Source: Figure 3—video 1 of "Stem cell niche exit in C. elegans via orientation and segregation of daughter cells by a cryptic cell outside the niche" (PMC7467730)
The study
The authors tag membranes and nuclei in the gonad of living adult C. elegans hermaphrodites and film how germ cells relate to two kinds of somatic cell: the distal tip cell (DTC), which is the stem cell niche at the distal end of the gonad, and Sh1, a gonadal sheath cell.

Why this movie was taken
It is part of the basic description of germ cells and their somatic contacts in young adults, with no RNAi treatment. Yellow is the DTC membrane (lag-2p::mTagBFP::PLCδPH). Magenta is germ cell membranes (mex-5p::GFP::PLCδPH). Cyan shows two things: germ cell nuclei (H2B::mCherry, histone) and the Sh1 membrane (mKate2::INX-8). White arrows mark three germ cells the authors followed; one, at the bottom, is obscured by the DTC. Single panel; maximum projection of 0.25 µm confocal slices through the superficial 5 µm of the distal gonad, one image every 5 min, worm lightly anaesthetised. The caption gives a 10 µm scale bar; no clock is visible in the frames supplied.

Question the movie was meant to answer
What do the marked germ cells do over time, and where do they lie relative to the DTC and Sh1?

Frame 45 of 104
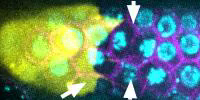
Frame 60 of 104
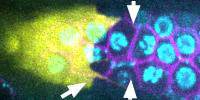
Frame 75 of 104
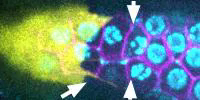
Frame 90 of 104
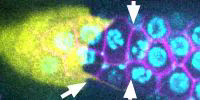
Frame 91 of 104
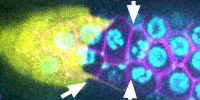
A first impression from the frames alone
Sh1-like haze may end near the new septum, covering the proximal sister more than the distal one. Seen: once the septum is complete, the cytoplasm of the proximal sister and the area above it carry a diffuse signal in the INX-8/histone channel, while the distal sister's cytoplasm looks darker. The dark pocket next to the DTC lacks the haze too. Inference: if the haze is Sh1 membrane, the division at the niche edge may have placed the sisters in different somatic neighbourhoods, with the septum close to the Sh1 edge. This bears directly on the movie's question. Confidence is low to moderate: out-of-focus H2B shares the channel, and the lower pair does not show the same contrast clearly.

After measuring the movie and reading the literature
Sheath-like haze over one of two sisters
In one of the two measurable germ cell divisions in this film, a faint haze, probably sheath-cell membrane, lies over the daughter farther from the niche and stops near the wall between the sisters, an arrangement the authors already drew and reported.

What cannot be settled comes first. Sh1 membrane and germ cell histone share one colour in this movie, so only z-slices or a second colour could prove the haze is Sh1. The best available substitute, a second division in the same film, came out against it.

The haze is seen in 1 of 2 measurable pairs. In the upper pair, at about 20, 25 and 30 minutes (three images), the proximal sister exceeds the distal one by 30, 28 and 13 grey levels. The sign holds in all tested settings at the first two times and in 87% at the last. The step lies near the new septum. The dark pocket beside the niche is indeed dark. In the lower pair the difference is -1, -8 and -11.

Three more results weaken a simple reading. A smaller excess on the proximal side, 7 to 17 levels, already exists before the septum. Some haze above the proximal sister is a neighbouring nucleus going out of focus. And the lower distal sister, which the authors draw bare at 15 minutes, carries an excess of 16 to 20 after the blur fit, so haze alone does not reveal Sh1.

I still favour Sh1 for the upper pair, at about 65%. Its excess is larger than that, and the authors outlined Sh1 over this same cell, with the edge along the boundary between the sisters, though from the same shared channel. In the Figure 4 movie, where Sh1 has its own colour, haze can be seen over one daughter's nucleus in the later images. My numbers there are weak: the box value jumps at metaphase, without drift correction, and automatic tracking failed.

Whether the division itself placed the sisters in different neighbourhoods is untested here.

None of this is new. The supplementary figure made from this movie annotates the arrangement for both pairs; the caption states it; the text gives 56 of 64 scored interface divisions as asymmetric, 9 of 11 with this marker set. Figure 6 and its supplement repeat it and concede that Sh1 is less clear in maximum projections. Figure 8 draws it as the model. A later paper argues that the tag itself displaces Sh1 and that Sh1 position does not govern stem cell exit; the authors disagree. What remains as new is a measurement of one cell's haze and a warning that the second pair does not match.

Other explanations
1. Out-of-focus H2B::mCherry as the main source: about 30%. For: same channel; the neighbour nucleus above is seen fading; the lower distal sister, with faint chromatin and drawn bare, carries an excess of 16-20. Against: the upper excess is larger (28-29) and in-plane blur does not account for it. Deep nuclei cannot be tested without slices.

2. Membrane-colour bleed through video colour compression: about 3%. Distal-bottom cytoplasm with similar red (73) has green of only 57 at 20 min, against 85 with red 67-80 proximally.

3. Display scaling or background shift: about 2%. Sisters are compared within the same image.

4. A tag effect, compatible with the best explanation and so not in the sum: Sh1 really there but displaced by mKate2::INX-8, as PMC9473689 argues.

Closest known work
Nearest: PMC7467730 (source, opened): same claim, same movie, same cell. Left as new: only a measured haze difference at 20-30 min, and the failure of the lower pair to show it; no new biology.

PMC7486116 (opened): Insight article restating that divisions are often asymmetric, with daughters contacting DTC or Sh1.

PMC9473689 (passages): argues mKate2::INX-8 is antimorphic and shifts Sh1 distally, and that Sh1 position does not set stem cell exit. Disputes the meaning in wild type.

PMC9467509 (passages): the authors' defence with other tagged proteins.

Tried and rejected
- Frames 60-91 as 32 time points: they are three images.
- Lower pair as replicate: came out against, -1, -8, -11.
- Haze as a stand-alone Sh1 detector: fails in the lower distal sister (+16 to +20).
- Figure 4 box series as proof of growth after division: it jumps at metaphase and is not drift-corrected; automatic tracking failed.
- Scoring Figure 6- and 7-videos: shared cyan.
- Division as the cause of the difference: it precedes the septum, and causation was not tested.

